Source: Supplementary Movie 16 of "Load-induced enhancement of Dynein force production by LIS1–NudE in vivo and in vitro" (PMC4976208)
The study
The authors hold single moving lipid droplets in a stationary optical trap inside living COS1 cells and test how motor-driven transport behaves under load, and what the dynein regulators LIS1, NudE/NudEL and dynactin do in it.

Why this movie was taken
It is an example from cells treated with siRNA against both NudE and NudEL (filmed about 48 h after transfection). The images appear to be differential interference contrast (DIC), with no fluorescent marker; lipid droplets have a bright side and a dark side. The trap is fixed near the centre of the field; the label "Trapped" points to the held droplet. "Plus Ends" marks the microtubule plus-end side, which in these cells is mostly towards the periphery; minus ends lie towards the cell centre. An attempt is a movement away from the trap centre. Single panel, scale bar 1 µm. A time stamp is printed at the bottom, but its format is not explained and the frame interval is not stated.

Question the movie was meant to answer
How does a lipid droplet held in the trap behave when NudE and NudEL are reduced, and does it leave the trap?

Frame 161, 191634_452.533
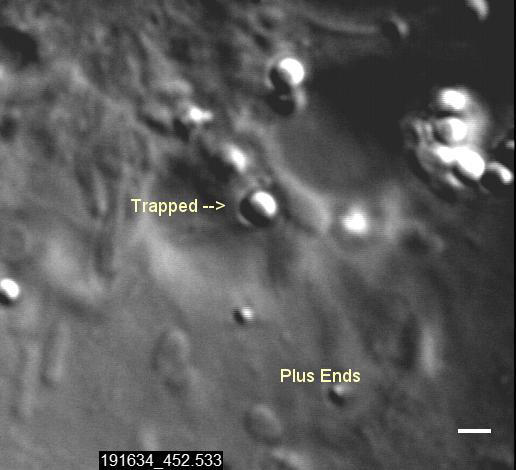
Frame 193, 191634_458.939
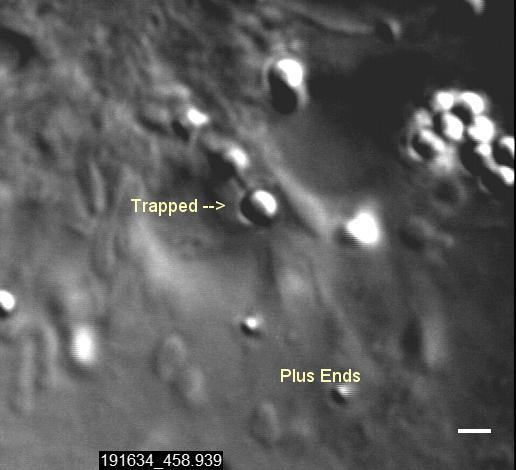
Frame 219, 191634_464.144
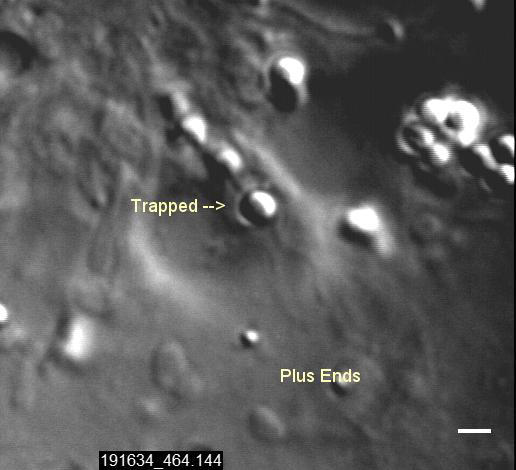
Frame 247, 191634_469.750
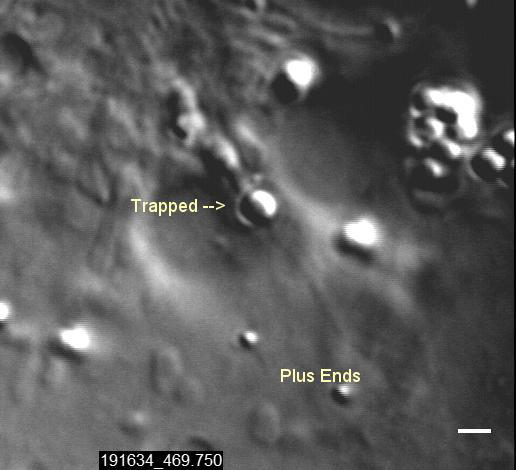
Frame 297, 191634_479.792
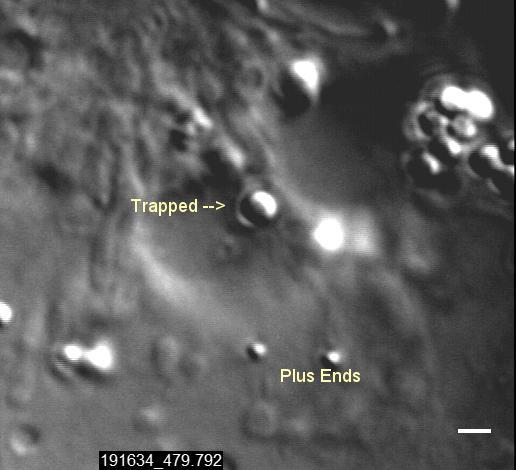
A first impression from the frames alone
A long sub-0.12 µm offset of the trapped droplet collapses, re-forms and collapses again, with no escape. Seen: by the notes' measurements, the droplet is centred for about 27 s after capture. It then sits 0.05–0.12 µm away from the plus-end side for nearly 40 s. It drops back within 0.2 s near 483.4, is displaced again within 0.6 s, and drops back finally at 489.0. Established: a motor pulling against a trap gives displacement followed by a fast return on detachment. Inference: a small plateau lasting tens of seconds differs from a simple build-and-snap attempt. It could be a motor held near stall at low force, a slowly leaking team, or a passive tether. A tens-of-seconds hold would be odd for dynein expected to lose persistence without NudE/NudEL, so either the tether reading or residual NudE/NudEL deserves testing.

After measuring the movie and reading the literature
A trapped fat droplet pulled inward for 30 seconds
In one cell with little NudE and NudEL, a fat droplet held by a laser trap sat about 70 nanometres off centre, away from the outer side of the cell, for about half a minute, slipped back, was displaced again for 5 seconds and snapped back; this looks like known motor pulling that lasted unusually long, but a snag on neighbouring structures is not excluded.

The droplet is really displaced, but this is one droplet, and the tests that would name the cause (force trace, motor inhibition, microtubule removal) are not in the files.

After capture it rests near one position until about frame 152, then moves roughly 90 nm away from the labelled plus ends over 3.5 s. Two trackers agree, both edges move, and tracking noise is about 5 nm. The offset exceeds 50 nm for 29 s. It wanders, peaks at 109 nm, makes a partial one-frame return at 284, decays to 43 nm, and drops almost to centre at 315. About half a second later it moves out again, stays about 77 nm off for 5 s, and snaps back 76 nm in one frame at 343. It never escapes. The second offset lies about 28 nm from the first; their directions differ by only about 20 degrees on a common centre, so I do not lean on direction to separate them.

Minus-end motors, probably dynein, are the best reading, at about 45%. Direction and abrupt returns fit. Several measurements do not help it. Jitter did not fall during the hold. The nearest droplet's tracker jumped at frame 318, an out-of-focus blob shifted around 313-325, and a noisy flow map showed the surroundings moving with the final return. Other windows stayed still at 343 and step correlations were near zero. Dragging by neighbours therefore stays a strong rival. The reader's 'low force' is not established: published stiffness would give about 3-7 pN, with uncertain laser power and size.

Long holds do not repeat: 0 of 5 other movies have one of 20 s or more. Shorter pulls with fast returns occur in 4 of 5, in knockdown and normal cells, lasting about 1 to 10 s. The paper already plots a NudE/NudEL knockdown droplet held about 9 s at low inward force before snapping back with a shifted baseline, and purified normal droplets holding for tens of seconds. Its mean for this knockdown is 2-3 s. The text does not mention the hold in this movie.

What is left as new is the length of one event in one droplet. Protein loss was about 90% in the population, unknown in this cell, and the authors discard traces disturbed by other organelles. The deciding test is this droplet's photodiode record, scored blind with many control and knockdown droplets. I rate it a real, modest new case of a known kind.

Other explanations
1. Contact with, or dragging by, neighbouring structures: about 35%. For: crowded field; slow onset; changed centre; the paper warns that other organelles interrupt traces. Measurements supporting it: the nearest droplet tracker jumped (65,53) nm at frame 318, opposite to the trapped droplet's (-21,-31), typical step 13 nm; the right-hand blob tracker shifted by hundreds of nm around frames 313-325, though its correlation falls as low as 0.65 and its circle was off target; annulus flow at the final collapse gave 26-47 nm in the same general direction on all four sides. That flow is unreliable (null intervals gave up to 123 nm, and smoothing can leak the droplet's own motion), but it is not evidence against the rival. Against: windows in a check moved at most about 10 nm at frame 343 apart from the blob; over the whole interval neighbour steps do not correlate with the droplet's (nearest: -0.01, 0.06).
2. Passive tether to microtubule, ER or another organelle: about 15%. For: long hold. Against: no visible link, no jitter reduction, appears 27 s after capture, fast second build-up (1-1.6 s).
3. Imaging or instrument artefact: about 5%. Both edges move and the background does not step; trap steering cannot be excluded without the laser record.
Residual NudE/NudEL (about 10% protein left in the population) is a variant of the motor reading, untestable here.

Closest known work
Nearest: PMC4976208 (source, opened). Same assay, cell and knockdown; Supp. Fig. 2i has a 9 s low minus hold with fast return, Supp. Fig. 4c,d holds of tens of seconds by purified WT droplets. Left as new: only the length, about 29 s in 1 knockdown-cell droplet, not plotted or discussed.
PMC6335402 (passages opened): same laboratory; persistence flat or falling after CDK5, 14-3-3ε or KIAA0528 loss; no long hold in passages read.
PMC13507173 (passages opened): magnetic-tweezers stall forces of phagosomes; different method, no such event in passages read.
PMC4674899 (abstract only): endosomes stalled by an elastic tether detach.
PMC4809892 (search result only): review on optical tweezers and organelle tethers.

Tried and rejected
Duplicate or spliced frames: none beyond the capture move. Stage shift: no matching step in background windows. Stiffer linkage: not seen. Neighbour trackers: only the nearest droplet gave usable correlation; the lower small droplet tracker pinned after about frame 290 and other circles were off target. Annulus flow: too noisy to decide and partly against me. Different pull directions (98 against 137 degrees): withdrawn as strong evidence because the angles used different centres. Movie 4 template correlation only about 0.84. A check stopped early; Movies 13 and 3 were rerun in a check.

